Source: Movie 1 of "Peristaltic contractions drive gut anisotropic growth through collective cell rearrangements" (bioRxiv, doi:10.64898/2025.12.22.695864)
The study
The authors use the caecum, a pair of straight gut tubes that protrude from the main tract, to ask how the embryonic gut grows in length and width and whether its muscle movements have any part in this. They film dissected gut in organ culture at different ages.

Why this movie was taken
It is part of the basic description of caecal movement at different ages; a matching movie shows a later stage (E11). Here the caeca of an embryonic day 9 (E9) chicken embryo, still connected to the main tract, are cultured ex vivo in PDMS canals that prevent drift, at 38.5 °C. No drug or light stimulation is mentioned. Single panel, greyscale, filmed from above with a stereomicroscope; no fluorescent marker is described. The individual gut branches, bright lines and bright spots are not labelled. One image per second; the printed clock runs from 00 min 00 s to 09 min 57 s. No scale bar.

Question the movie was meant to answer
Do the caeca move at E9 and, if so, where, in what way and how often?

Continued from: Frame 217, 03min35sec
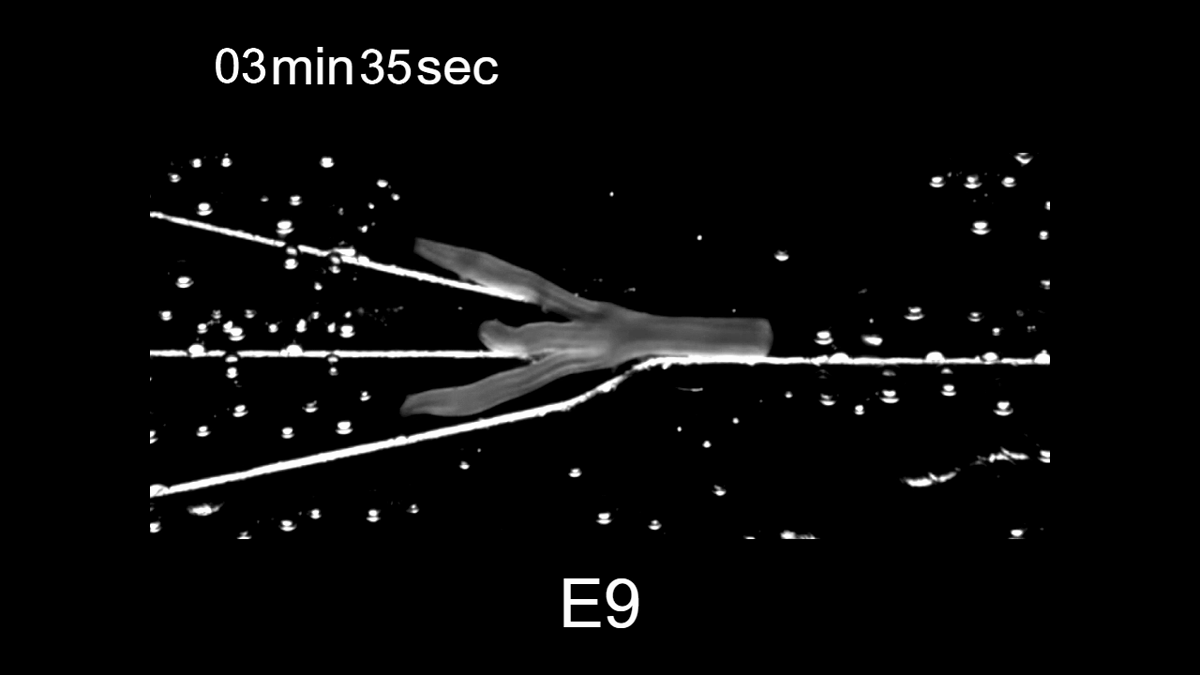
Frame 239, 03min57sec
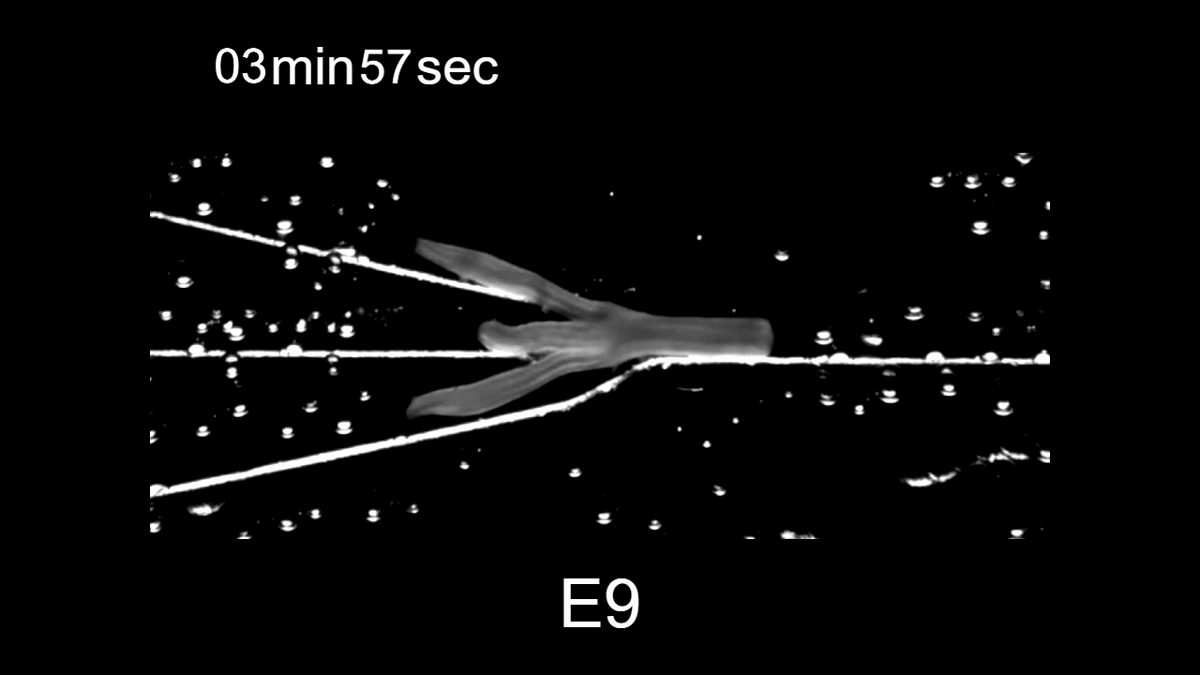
The lower caecum's ring reaches the neck at about 3 min 37 s and the organ relaxes behind it. The tip peaks at that moment and falls back mostly within the next ten seconds, then more slowly. The blind end keeps its width throughout, so what is released is the lengthening of the body behind it, probably as muscle force falls and the wall recoils.

This is the second complete passage from blind end to junction, about a minute after the first, so the cycle of slow distal start, fast run and passive recovery is reproducible. No ring is seen turning into the upper caecum when the wave reaches the shared base.

The upper caecum relaxes over the same interval. Its tip draws back quickly at about 3 min 38 s, and its distal ring fades. In the ileum two slow bands approach each other, one heading for the cut end and one coming from it, and a weak pale patch brightens near the cut end of the hindgut. The main tract is therefore active but shallow and slow beside the caeca.

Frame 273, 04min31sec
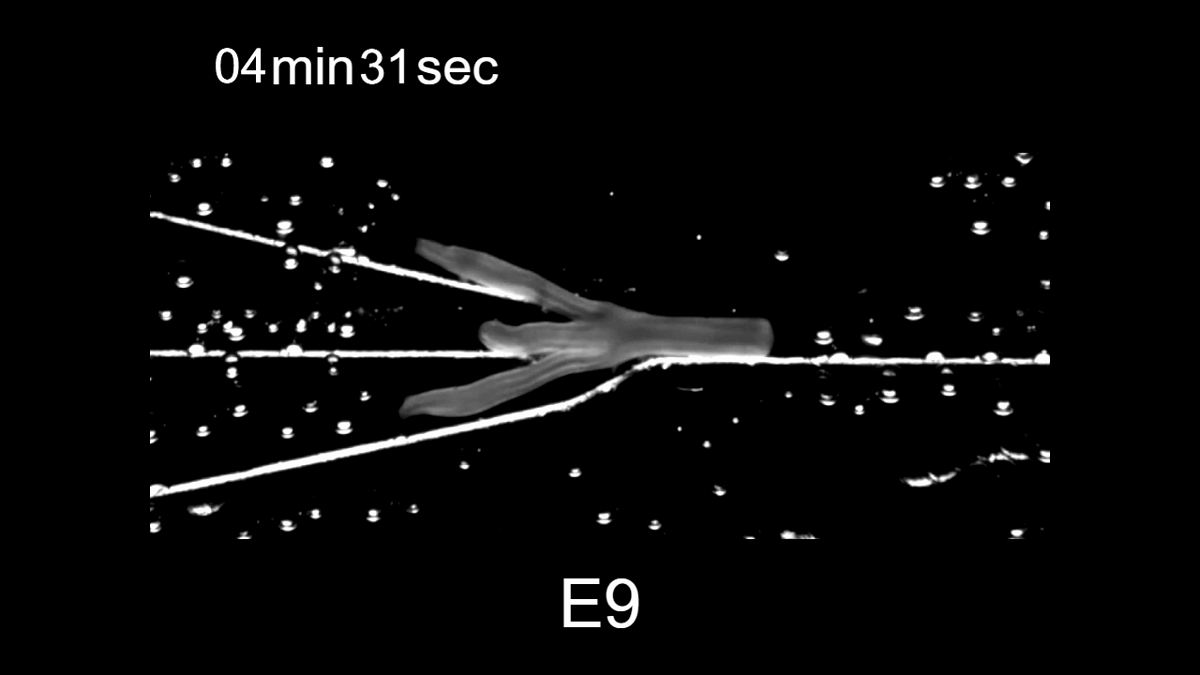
The lower caecum contracts again, and this ring starts a little way behind the blind end and spreads both ways. A narrowing appears about one caecal width from the tip at about 4 min 15 s. One front moves outward, reaching close to the tip by 4 min 22 s, while the other moves inward, slowly at first and then fast, crossing the broad part at 4 min 25 s to 4 min 29 s and nearing the neck by 4 min 31 s. A wave leaving one site in two directions is good evidence for a local initiation site with excitable muscle on both sides. The tip makes a small early advance and a larger one during the fast run. This passage reaches the neck about 55 s after the last.

The upper caecum forms its own ring just behind its blind end from about 4 min 20 s, deepening and moving inward by 4 min 31 s without moving the tip. It overlaps the lower wave but differs in course, so coordination remains open.

In the ileum the two opposing bands meet near mid-length at about 4 min 05 s, and the inner one does not clearly continue, as expected if waves cancel on meeting.

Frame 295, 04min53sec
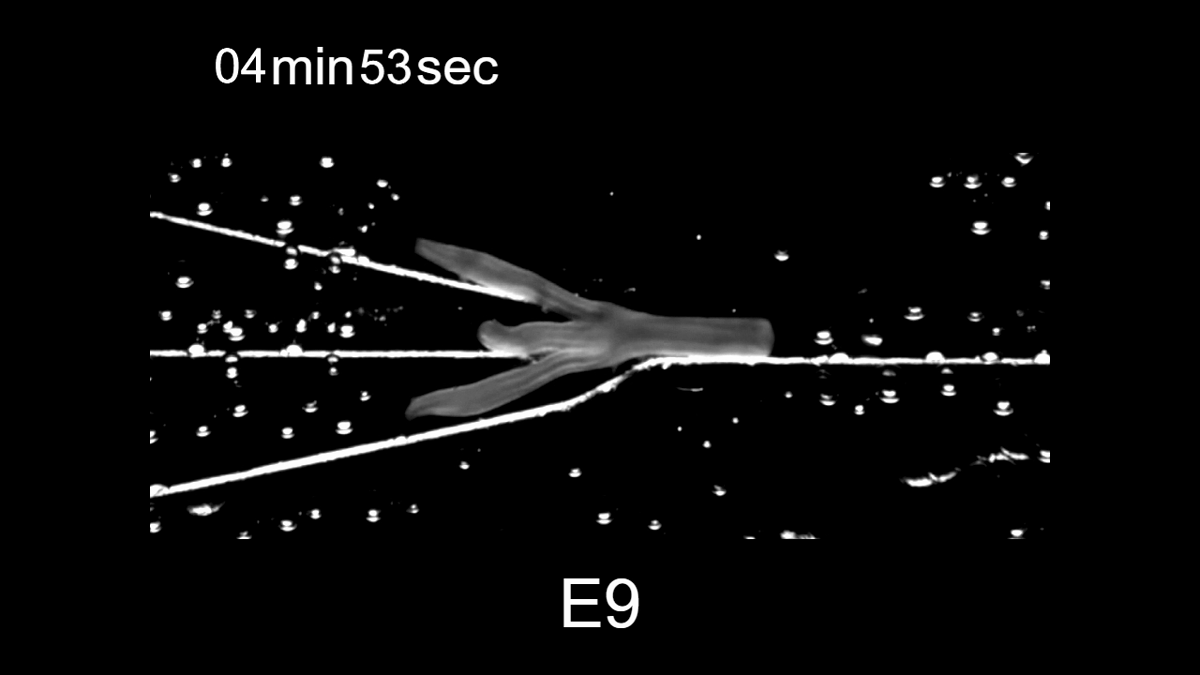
The lower caecum's ring enters the neck at about 4 min 32 s and the organ relaxes. The tip peaks then, draws back most by about 4 min 42 s and creeps afterwards. The blind end keeps its width, so the recoil again belongs to the body of the tube, where muscle that has just shortened is letting go.

The upper caecum's shallow distal ring does not simply fade in place. The dent in its outer wall shifts inward until about 4 min 43 s, and a faint paler band continues toward mid-organ afterwards. This is a slow travelling ring like the early phase seen in the lower caecum. It leaves the tip almost still, which fits a narrow constriction close to the end having little tissue beyond it to push.

No wave starts at the upper caecum's neck when the lower one's ring reaches the junction, so the overlap of the two caeca is not explained by direct handover at their shared base. The ileum still carries pale bands, and its cut end moves outward slightly toward the end of the interval.

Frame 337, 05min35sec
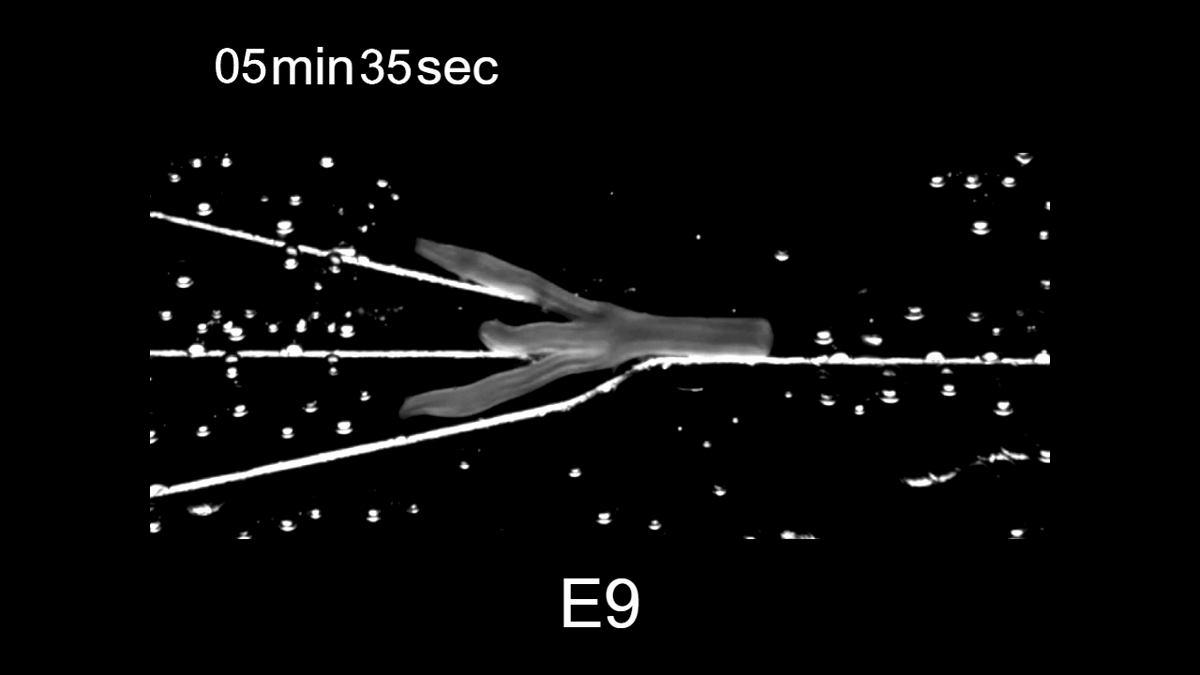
The upper caecum fires first from its junction end, and the lower caecum follows later with a ring from its distal part. At about 4 min 55 s the upper caecum's neck tightens, its tip jumps outward by about a tenth of a caecal width, and the constriction runs outward past the middle by 5 min 06 s. There it stops, probably because it meets the slow ring that had been moving inward from the blind end; muscle that has just fired cannot fire again at once. The tip settles back by about 5 min 20 s.

In the lower caecum a narrowing appears about one caecal width behind the tip at about 5 min 19 s and spreads both ways. The inward front creeps, then accelerates, and is about halfway along at 5 min 35 s while the tip is pushed outward. Starting a little behind the tip repeats the last cycle, and roughly one-minute spacing supports a slow, spontaneous initiation site.

Near the end the upper caecum's outer wall begins another dent behind its blind end. A slow band travels along the ileum toward its cut end until about 5 min 25 s.

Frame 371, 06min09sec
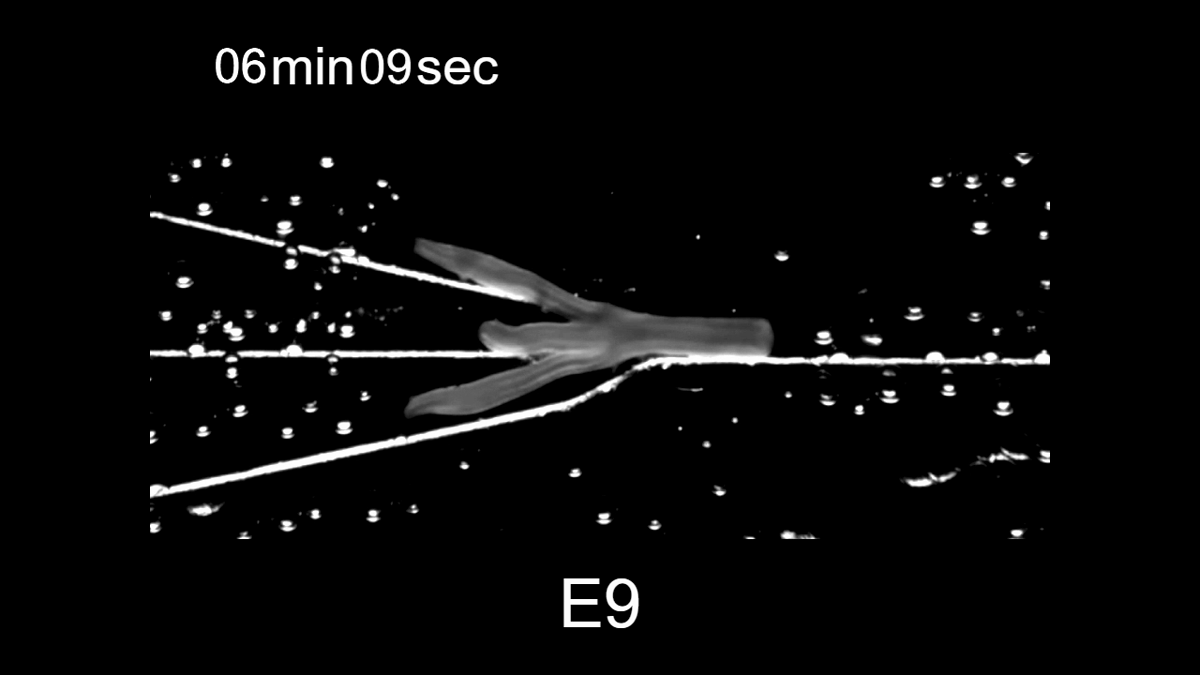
The lower caecum's ring completes its run to the junction and the organ recovers. It reaches the neck at about 5 min 37 s, when the tip is at its furthest, about a fifth of a caecal width out from rest. The tip then draws back most in the next ten seconds and creeps until 6 min 09 s. No new ring appears in this caecum, so the whole length has contracted in turn and is now in its quiet phase.

The upper caecum is not quiet. The dent behind its blind end deepens at 5 min 35 s to 5 min 50 s and moves inward, and a shallow ring reaches near mid-organ by 6 min 09 s. It hardly moves the tip. These distal rings have recurred roughly every 65 to 75 s, so this blind end fires about as often as the lower one's, only more weakly and with slower spread.

The ileum becomes still from about 5 min 40 s. In the hindgut a pale band starts to move away from the junction near the end of the interval, probably shallow contraction there.

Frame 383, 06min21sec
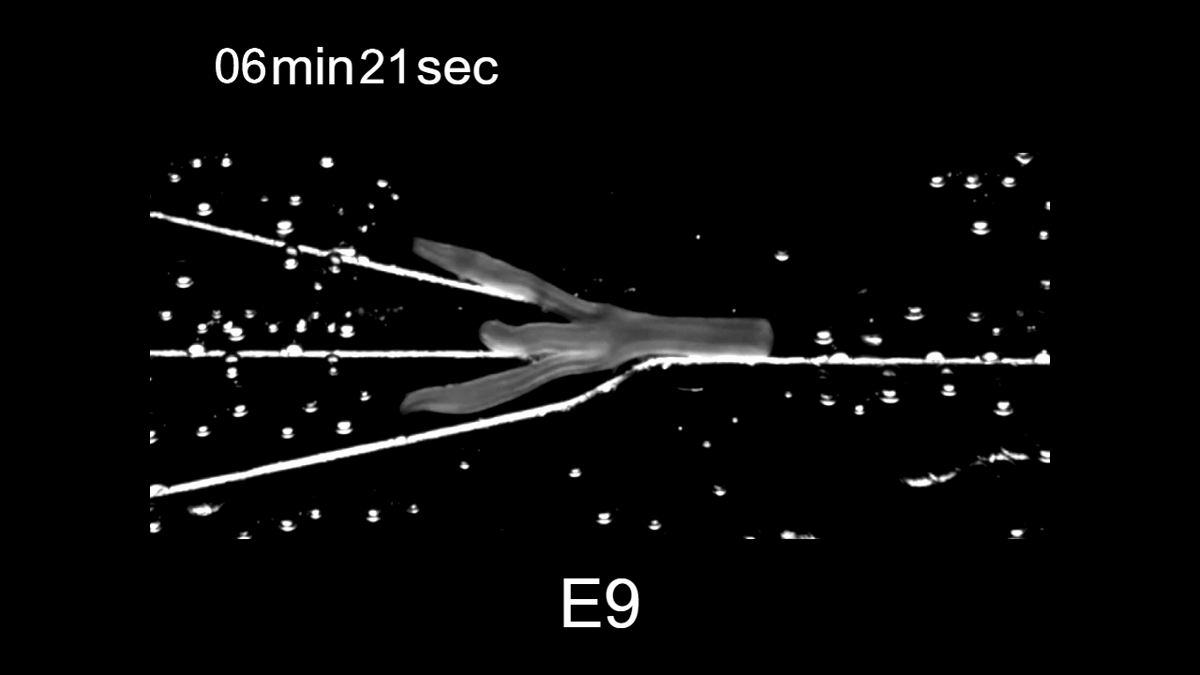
Both caeca now contract from the junction at almost the same time. The upper caecum's tip starts outward at about 6 min 17 s and the lower one's within about two seconds. By 6 min 21 s both necks are tightening while the blind ends are simply pushed outward, each keeping its width. In the lower caecum this reverses the last four passages, which all began near the blind end and ran inward. It resembles that caecum's first wave.

A shared start suggests a common excitation at the base, where the two caeca join the main tract. Earlier junction waves occurred in one caecum alone, so the link is not obligatory and this could still be coincidence. The hindgut has begun sending faint pale bands away from the junction, so its muscle is active too, though nothing here shows that it triggers the caeca.

In the upper caecum the slow ring that came from the blind end is still present near mid-organ, directly in the path of the new outward wave. The ileum stays quiet.

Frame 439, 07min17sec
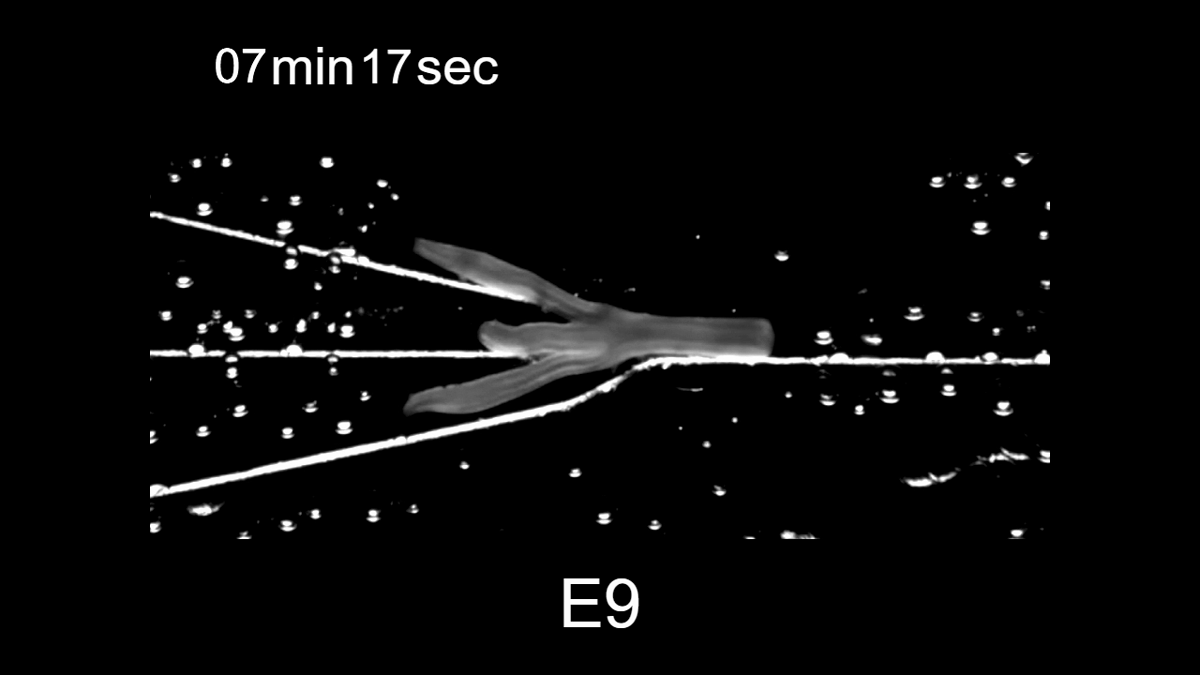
The lower caecum's wave runs outward from the junction and dies near the blind end. It crosses the middle by about 6 min 25 s and the broad part by 6 min 31 s, then slows sharply and lingers as a paler band about one caecal width behind the tip until about 6 min 50 s. The tip peaks near 6 min 31 s and then draws back more slowly than after the inward waves, probably because the ring is still held in the outer part. By 7 min 17 s only slow recoil remains.

In the upper caecum the outward wave meets the slow ring near mid-organ at about 6 min 25 s and both end there. That looks like the collision of two excitation fronts, each running into muscle that has just fired. From about 6 min 40 s a new shallow ring starts behind that blind end and moves inward until about 7 min.

The hindgut is unusually busy: faint pale bands travel away from the junction about every 15 s, too shallow to bend its outline. They are much more frequent than the caecal waves, so the caeca do not simply follow the hindgut. The ileum is nearly still.

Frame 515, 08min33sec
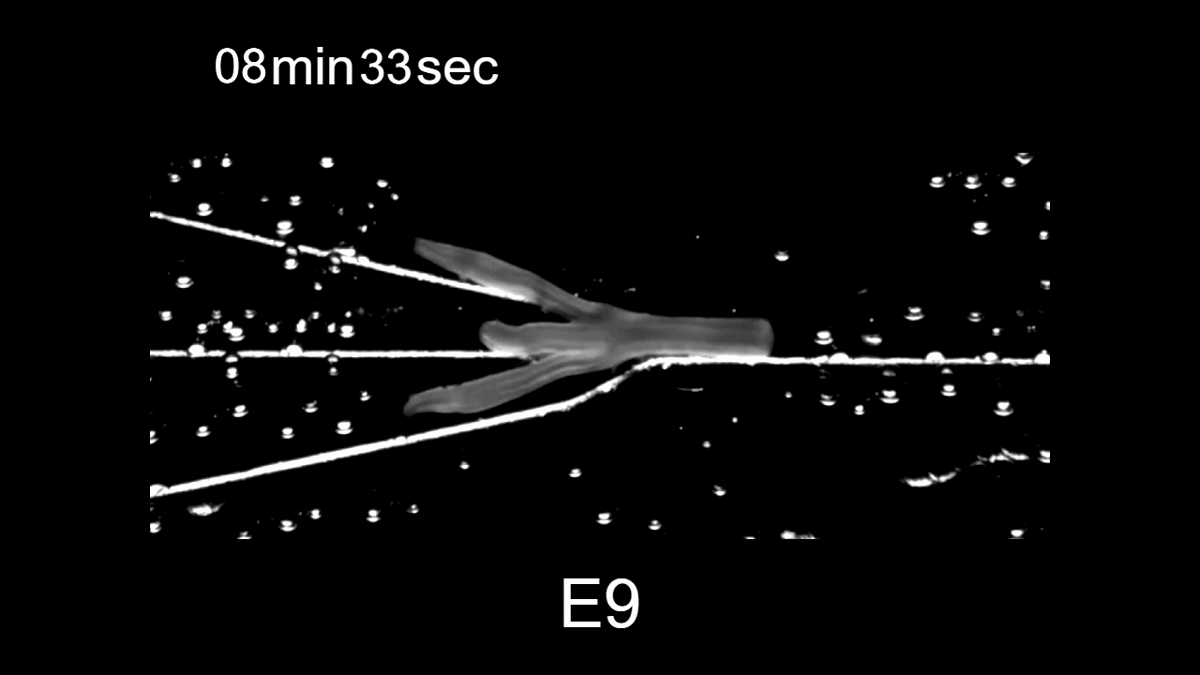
The lower caecum rests for an unusually long time while the upper caecum contracts. No narrowing forms in the lower caecum until about 8 min 13 s, more than a minute and a half after its last wave died. The small sharp notches on its ileum-facing wall are lasting surface features. A ring then appears just behind its tip and creeps inward; at 8 min 33 s it shows as a dip and a paler band across the tube about a quarter of the way along, with the tip almost still.

The upper caecum's neck fires at about 7 min 58 s. Its tip jumps outward by about a tenth of a caecal width, its largest push, and the constriction runs outward past the middle by about 8 min 13 s. A ring behind its blind end is present at the same time. The lower neck does not join in, although the two fired together about 100 s earlier, so coupling at the base is at most intermittent.

The hindgut goes on sending faint bands away from the junction about every 15 s, and the ileum stays quiet. Neither pattern predicts when a caecum fires.

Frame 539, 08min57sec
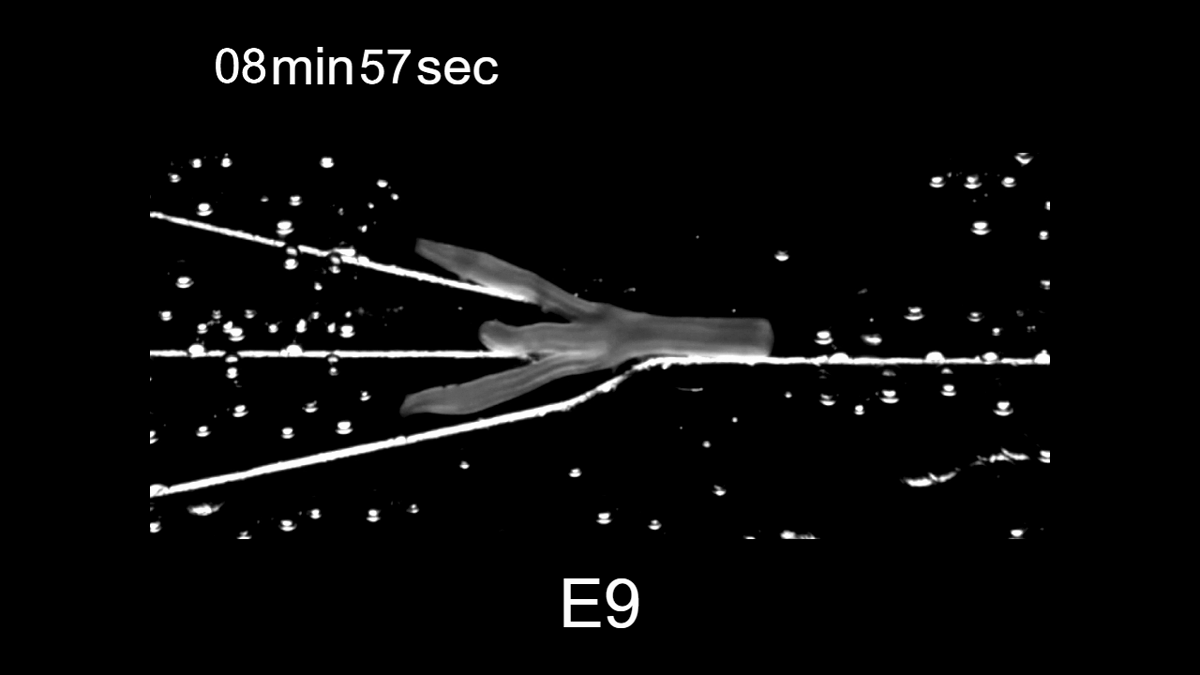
The lower caecum's ring changes from a creep to a run and crosses to the junction. At 8 min 33 s it lay about a quarter of the way from the tip; it moves slowly inward until about 8 min 45 s, crosses the broad part by 8 min 49 s and reaches the neck by 8 min 51 s. The tip is pushed outward mostly in the last few of those seconds and is already drawing back at 8 min 57 s.

This shows why narrowing precedes tip advance by 15 s or more in this direction: it is one ring, slow near the blind end and fast once it reaches the body. No second, broader contraction is needed. The blind end keeps its width as it moves. This is the fifth inward passage in this caecum, and it follows a gap of about two and a half minutes since the last wave entered, so firing is irregular.

The upper caecum only settles back from its last wave. In the ileum, after about three minutes of quiet, a ring tightens abruptly near mid-length at about 8 min 48 s. The hindgut's run of bands is ending.

